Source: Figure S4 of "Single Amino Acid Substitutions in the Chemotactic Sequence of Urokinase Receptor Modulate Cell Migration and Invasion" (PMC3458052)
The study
The authors replace one amino acid, serine 90, in the urokinase receptor (uPAR), a cell-surface protein, with proline or glutamic acid, and test how human cells carrying the variants adhere, migrate and invade.

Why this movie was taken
It is the untransfected reference in a set of five scratch-wound movies (S4 to S8). The cells are parental HT1080 human fibrosarcoma cells, which have their own normal uPAR. A confluent layer in a 24-well plate was scratched with a sterile pipette tip and kept in medium with 10% serum at 37°C, 5% CO2. Single panel, inverted phase-contrast microscope, no fluorescent marker. One field that includes the scratch was imaged every 30 min for 20 h; the file has 39 frames and no printed clock, so the exact time of the last frame is unsure. A white rectangle and a horizontal line labelled 675,68 µm (decimal comma) are overlaid; the line spans the rectangle's width and can serve as a scale.

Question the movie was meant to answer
How do the scratched area and the cells around it change over time in unmodified HT1080 cells?

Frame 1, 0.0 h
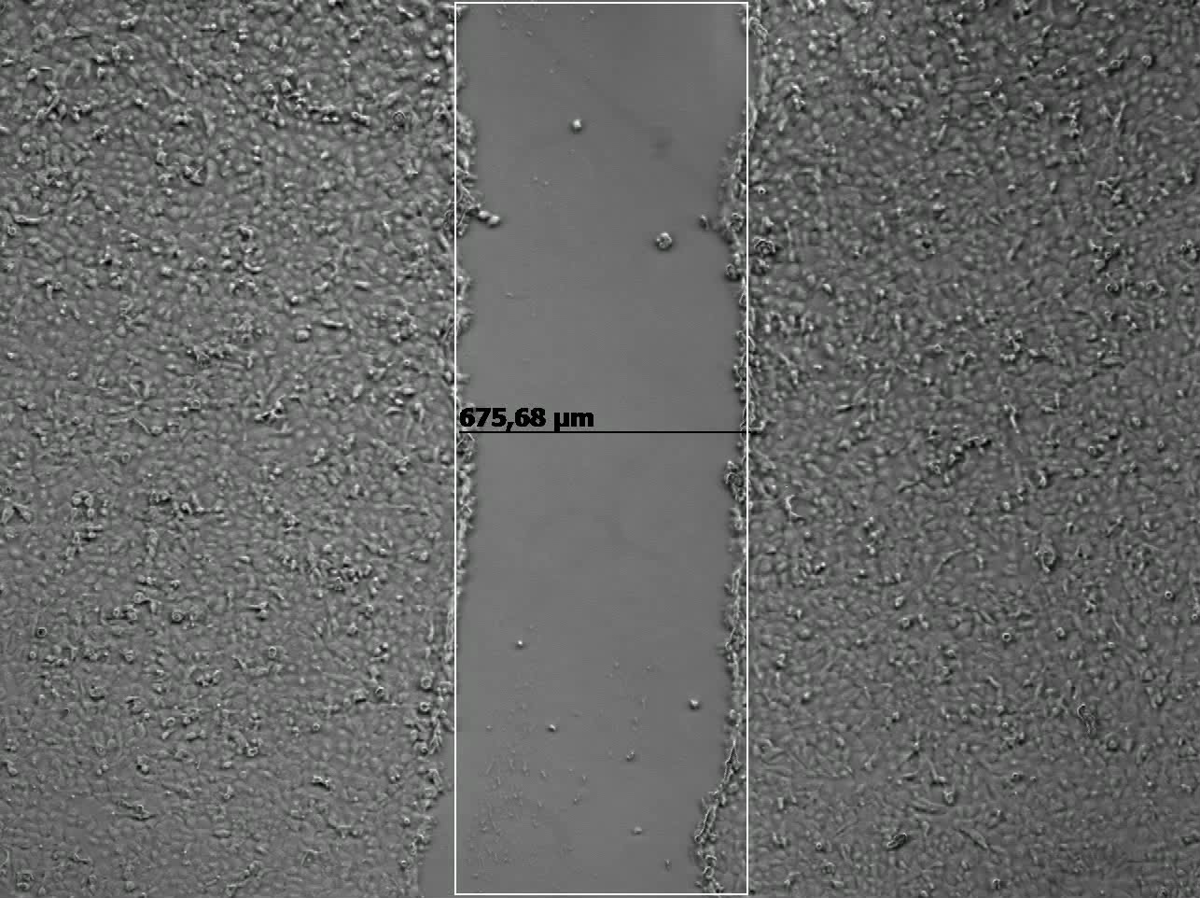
HT1080 fibrosarcoma cells have just lost a strip of neighbours, so the cells lining the scratch have a free side for the first time since the layer became confluent. From other work, such mesenchymal tumour cells respond by extending actin-driven lamellipodia into open space, gripping the substrate through integrins and pulling forward, often as loosely connected individuals. Their own uPAR, a lipid-anchored receptor, binds urokinase and the serum protein vitronectin, and signals through partners such as integrins to promote adhesion and motility. This movie sets the baseline for the serine 90 variants. With 10% serum over 20 h, division can also help fill the gap, so closure will not measure migration alone.

At this moment the layer is wounded but not yet visibly responding. On both sides the cells are tightly packed and polygonal to short-spindle, with scattered bright rounded cells that could be dividing, loosely attached or dying. The wound margins are ragged, thickened ridges, probably cells crumpled and piled up by the tip. The gap, roughly 600 µm wide by the scale line, holds only a few rounded cells or fragments, and no broad protrusions reach into it at this magnification.

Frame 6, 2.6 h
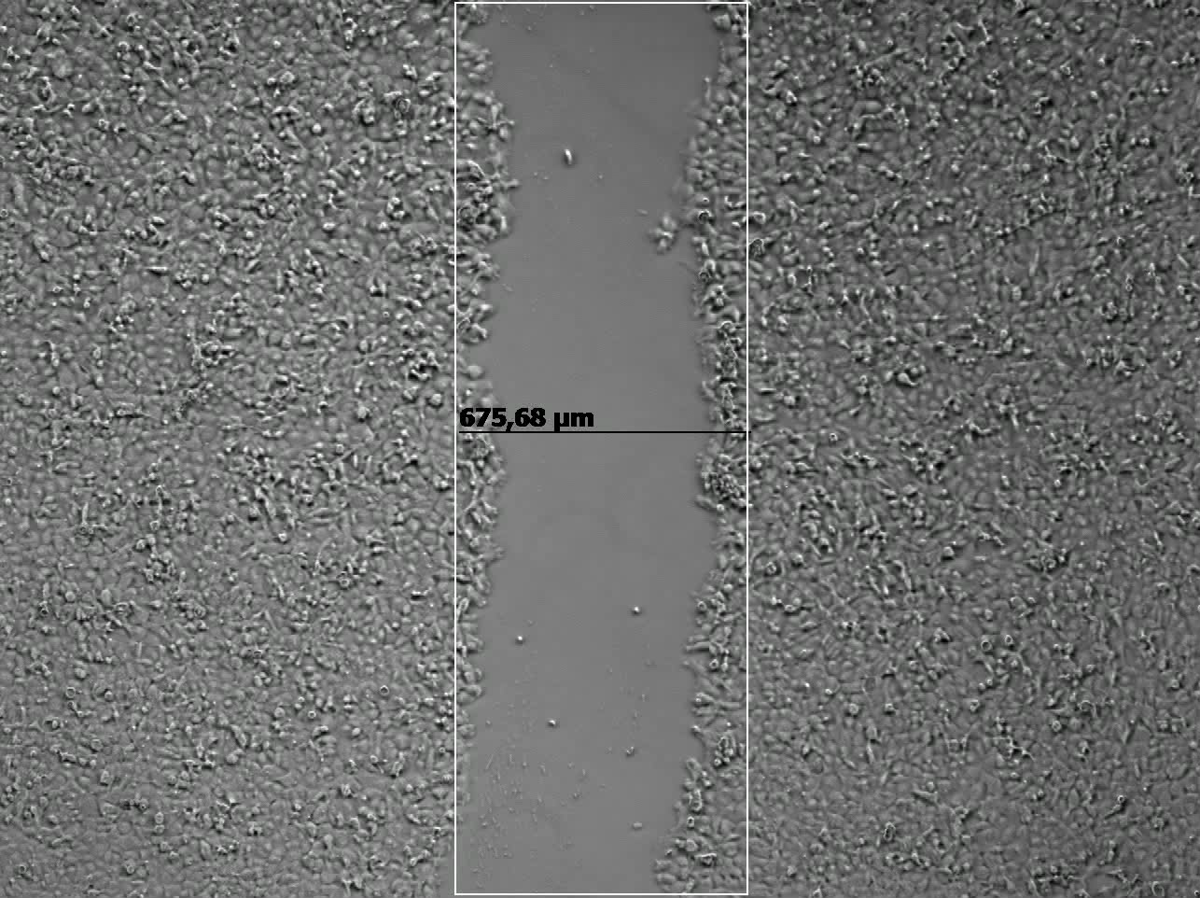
The HT1080 cells on both margins are already invading the gap, with little lag. The front starts to move within the first hour and keeps advancing, narrowing the gap from roughly 600 to 470 µm, or about 25 µm per hour per side. This is much too soon for proliferation to explain most of it, so active migration probably dominates, though early on the crumpled ridge unfolding and respreading may add to the advance.

The compact ridges have loosened into bands several cells deep, with individual cells jutting out unevenly. The layer behind stays continuous, so followers are evidently moving up or spreading as the front advances. Free space probably lets the edge cells polarise, with Rac-driven actin protrusion and integrin grip on serum vitronectin, which uPAR can reinforce; none of these molecules is visible here. A rounded clump in the gap becomes irregular from about 1.6 h, probably attaching and spreading on the bare substrate.

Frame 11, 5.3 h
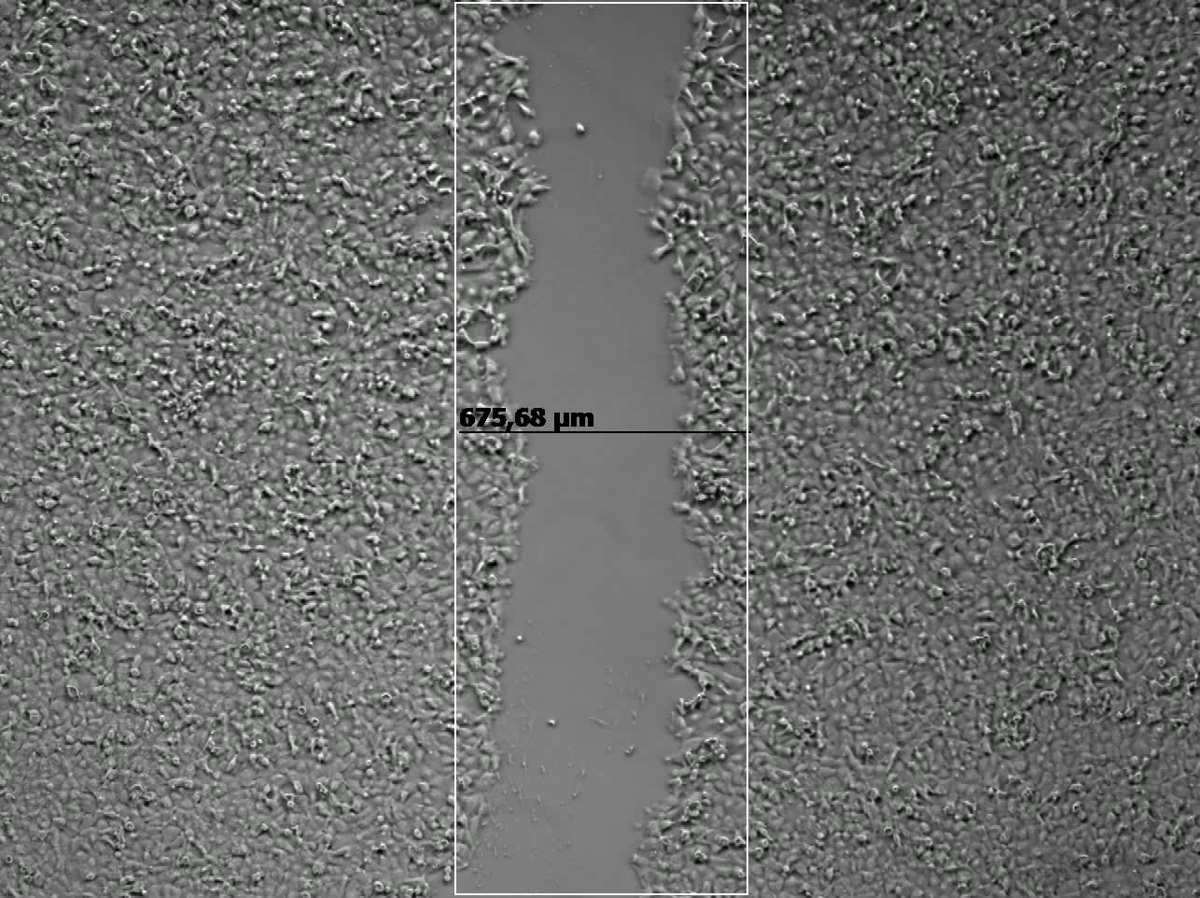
The HT1080 cells keep advancing from both sides, now a little more slowly, and the front is changing from a compact rim into a loose network of crawling cells. The gap narrows from about 470 to 355 µm, or roughly 21 µm per hour per side. The slowdown is modest, but it fits the idea that unfolding of the crumpled ridge added to the first advance.

Along one margin, cells become long and branched, and from about 4 h cell-free holes open behind the leaders while thin bridges still join them. Leaders are probably pulling forward faster than followers can fill in, as expected for mesenchymal cells with weak cell-cell adhesion. On the opposite front, a broad, thin fan spreads into the gap from about 4.2-4.7 h, the shape expected of a lamellipodium. The attached clump proves to be several cells, which radiate outward and join that front by about 3.7 h.

A lone cell in the gap elongates at 3.2-3.7 h and reverses direction, moving back along the gap at roughly 35-40 µm per hour while nearby specks stay put. A reversal with a change of shape favours crawling over passive drift, although the cell remains compact.

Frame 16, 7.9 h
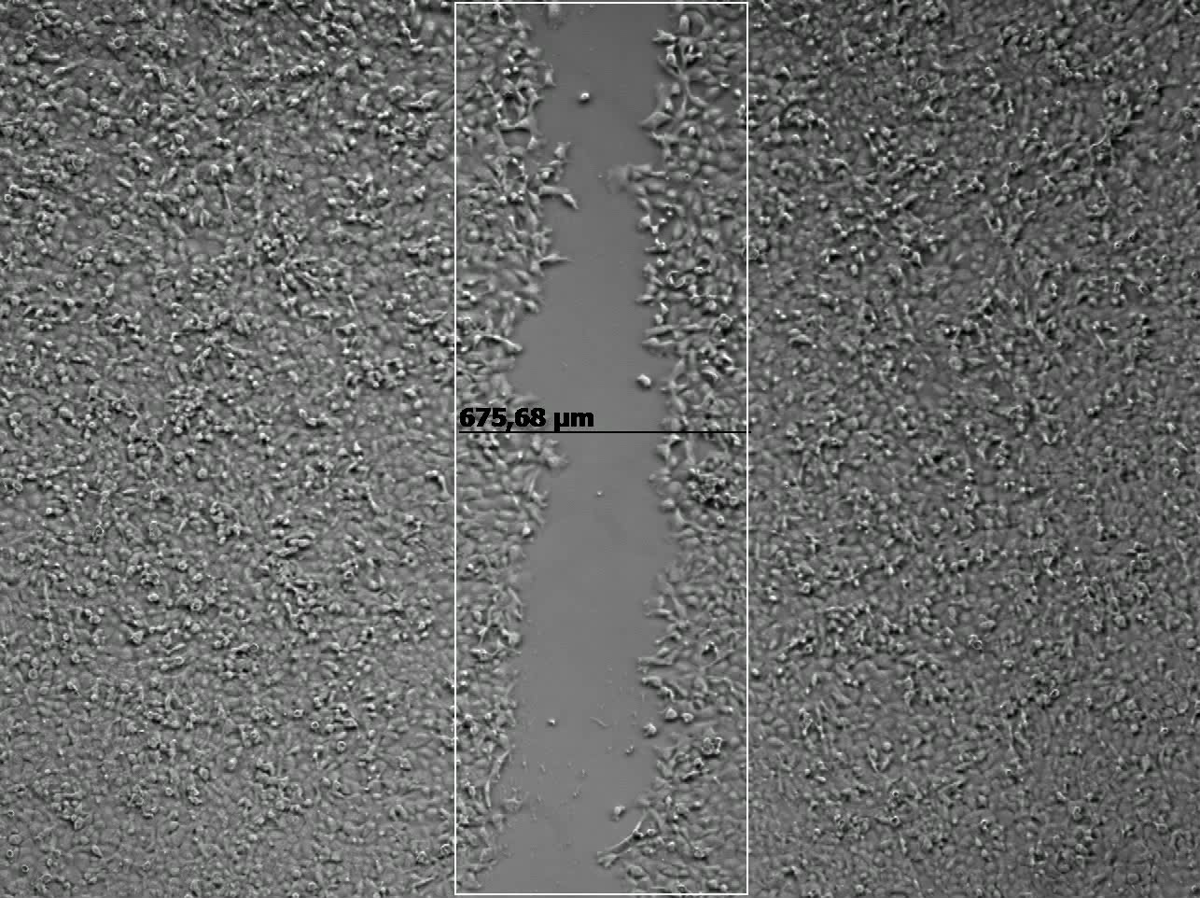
The HT1080 cells keep invading from both sides, still slowing gradually. The gap narrows from about 355 to 265 µm, or roughly 18 µm per hour per side against about 21 before. The advance remains steady enough that sustained crawling probably drives most of it.

Followers are catching up. The ring-shaped hole behind one margin is still open at 5.8 h and largely filled by 6.8 h, so the earlier openings were temporary: weakly attached cells separate, then neighbours spread or crawl into the space. The layer behind stays continuous while its cells keep rearranging, although a contribution from division cannot be excluded.

The front is also becoming more uneven. The thin fan on one front persists and its cell moves forward behind it, as expected if a lamellipodium leads that advance. Elongated leaders reach toward it from the other margin, narrowing the gap there to about 95 µm, while a bay just below lags at up to 370 µm. Individual polarity, more than a coordinated sheet, therefore seems to set local speed. The lone cell continues back along the gap at about 30-40 µm per hour until about 6.8 h, then stretches crosswise and rounds again by 7.9 h. These shape changes support crawling with weak attachment.

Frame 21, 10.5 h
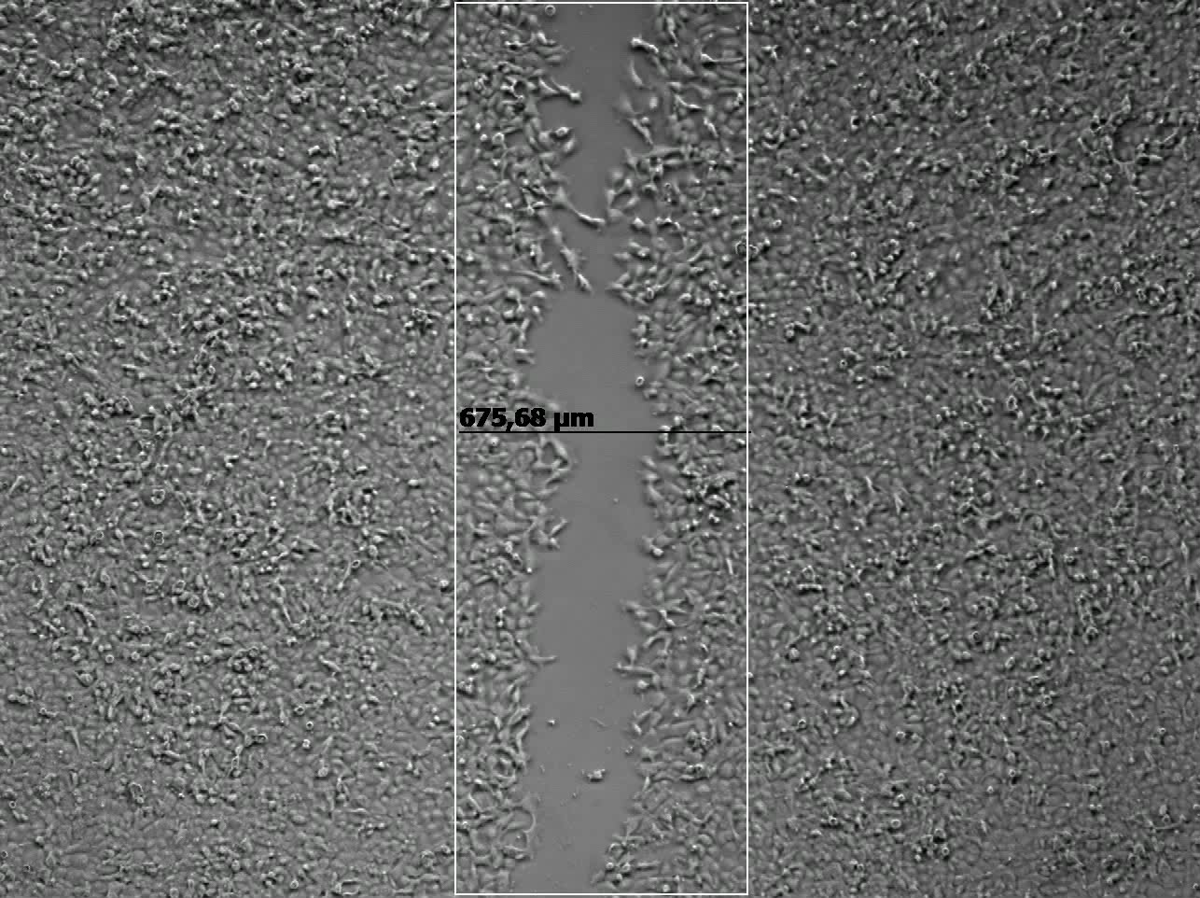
The HT1080 cells keep migrating inward, but closure is now very uneven and somewhat slower overall. The average gap falls from about 265 to 180 µm, roughly 15 µm per hour per side. The ragged edges make this approximate, so it is weak evidence for a true drop in cell speed.

Along one margin of the upper wound, elongated cells extend obliquely across the gap from about 9 h. The foremost reaches the opposite front by about 10.0-10.5 h, as closely as this resolution can show, while a second remains tens of micrometres short. The bay below is still about 230-260 µm wide. Leaders therefore do not pull the whole edge forward with them, which strengthens the case for individual polarity over sheet-like advance. Cells behind them form a loose, branching network, probably held by transient contacts.

The lone cell elongates at 8.4 h, puts out a long process toward one front by 8.9-9.5 h and joins it by 10.0 h, so it was viable and able to attach and spread. In the bay, another isolated cell that had spread into a spindle rounds up by 10.0-10.5 h, as cells do on entering mitosis. The layer farther back stays continuous while its cells rearrange.

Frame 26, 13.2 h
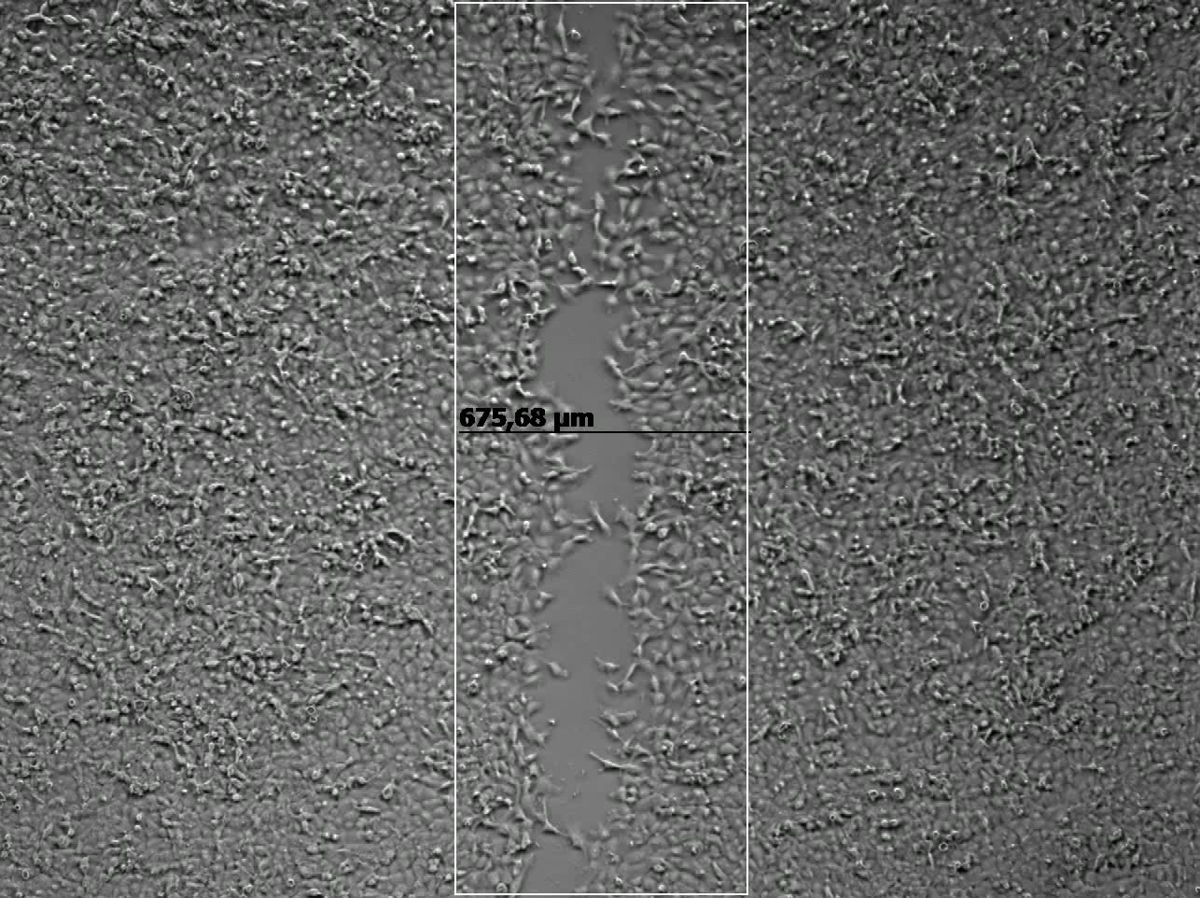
The HT1080 fronts are now joining across the wound at separate points, so the single gap is breaking into pockets. Leaders from opposite margins meet above the large bay at about 11.6-12.1 h. That crossing opens again at 12.6 h as one of its cells rounds up; by 13.2 h a bright pair stands in its place and the crossing has reformed. This probably shows a leader dividing and its daughters helping to rebuild the link. Near the lower end, a chain of stretched cells reaches the opposite front by 13.2 h, and between the pockets elongated cells nearly touch. The average gap narrows from about 180 to 95 µm, roughly 16 µm per hour per side. The bay shrinks to about 170 µm, so its cells are slow rather than stalled.

Division at the wound edge is clear in the bay: a rounded cell becomes two by 11.1 h, the pair separates with a fine thread between them at 11.6 h, and both spread at the front by 12.1 h. Proliferation therefore adds cells to the gap, though its share is unmeasured.

Bridging seems to start with a few polarised cells, with neighbours filling in around them. The margin stays ragged, which gives no hint of an edge cable drawing it shut. A small opening among thin, stretched cells beside the bay from about 12.1 h again suggests weak cell-cell adhesion.

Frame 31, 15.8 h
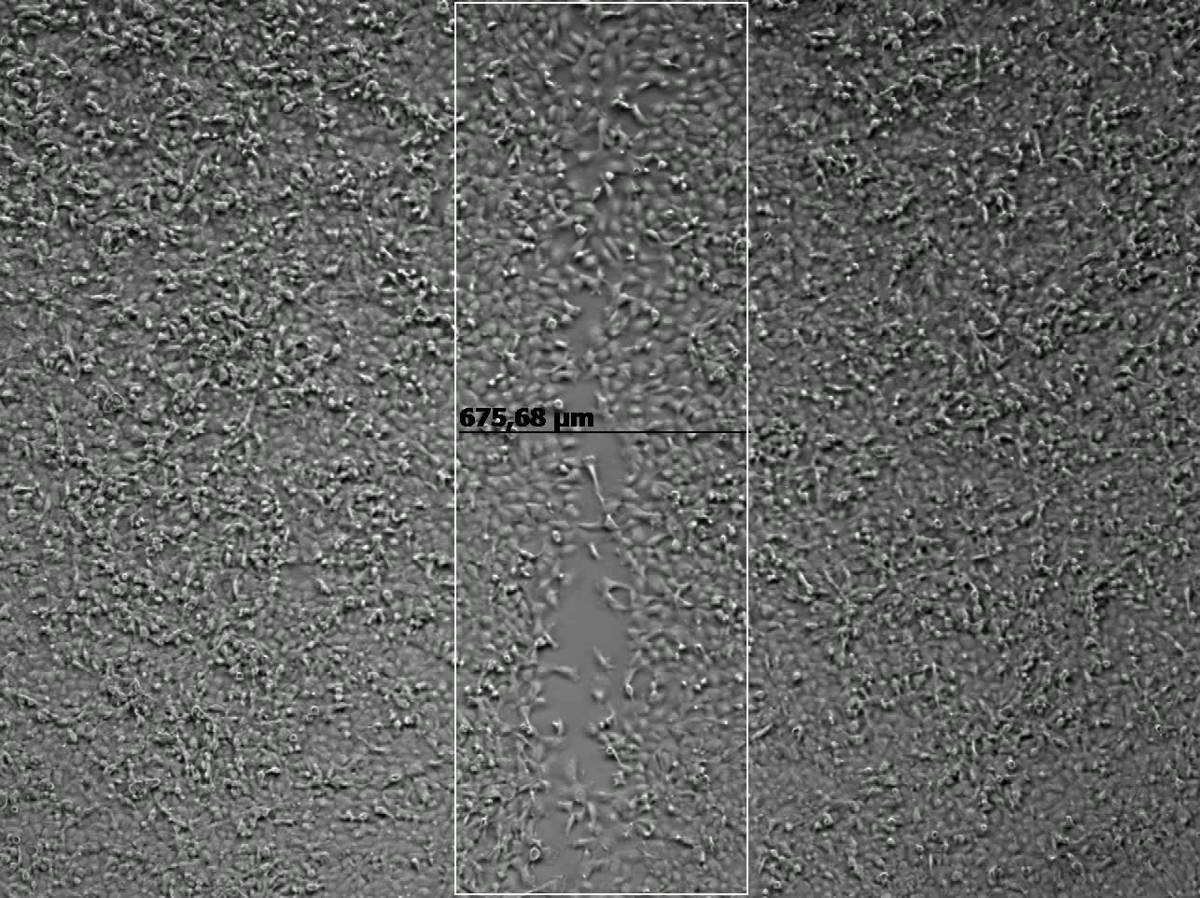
The HT1080 cells are now knitting the upper wound into a continuous but loosely packed population, while the lower gap stays open. Above the bay, the separate crossings thicken from about 13.7 to 14.7 h as neighbours move in, and by 15.8 h only small clefts remain. Division contributes locally: in this joined strip a bright single cell at 14.7 h is a close pair at 15.3 h, and two elongated cells lie there at 15.8 h. The bay shrinks from about 170 to 70-80 µm wide, mostly through advance of its left side, so cells that lagged earlier could still migrate well.

Not every crossing holds. The chain near the lower end lets go of its own margin by about 14.2-14.7 h, reopening a single lower gap roughly 800 µm long; other cells cross it again by 15.8 h, leaving a main pocket of about 560 µm. Weak, transient contacts would allow this. The pocket is still roughly 175 µm across at its widest, and individual leaders stand in it without their neighbours, again fitting local, cell-by-cell invasion.

Between the pockets, a leader branches and then becomes a long spindle lying nearly along the gap by 15.8 h. It may be reorienting after meeting cells, as in contact inhibition of locomotion, but following remaining free space would look similar. The joined region remains sparser than the layer behind, so contact precedes restored density.

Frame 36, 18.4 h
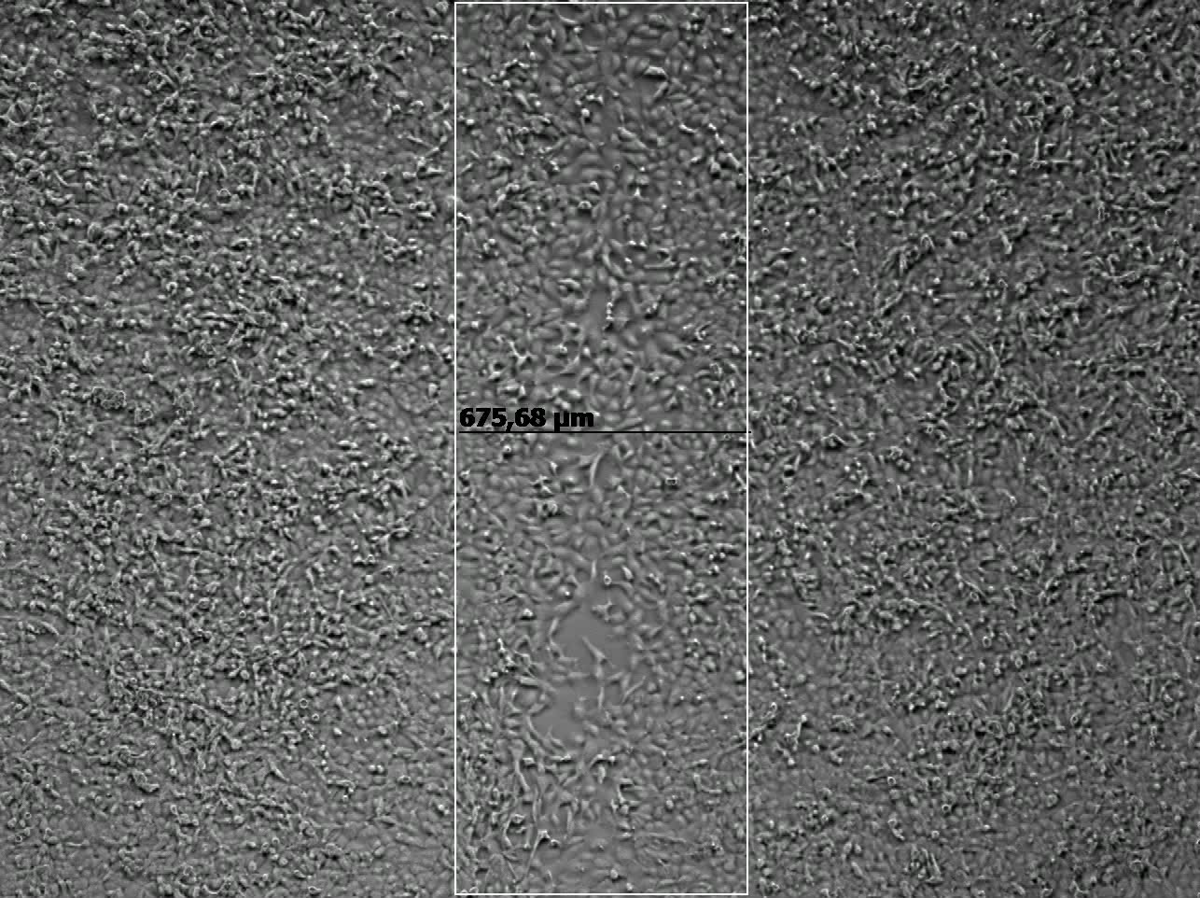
The HT1080 cells have now joined the two sides along most of the wound, leaving open space mainly in the lower half. The upper bay is reduced to a narrow cleft by about 17.4 h, a few tens of micrometres wide, and a remnant is still visible at 18.4 h. In the lower wound, the main pocket shortens from roughly 560 µm to an open stretch of about 300 µm as cells bridge its ends. Cells reaching in from one side meet those in the middle by about 17.9 h, dividing that stretch into an upper space still about 170 µm across and a smaller cleft below. Closure here therefore spreads mainly from existing crossings, probably because cells crawl into the adjoining space, rather than by both edges advancing evenly.

Inside the upper space, a branched cell reaches toward neighbours with little cover behind it. The long spindle farther up stays nearly in place but changes its tilt while neighbours close in, so contact may be limiting its movement, though free space is also running out. Near the lower end, several elongated cells lie along the old wound axis, perhaps guided by neighbours.

Cells in the joined strip remain flatter and more loosely packed than those behind, so cover returns before density. Crowding and division could both raise density later; their shares cannot be measured here.

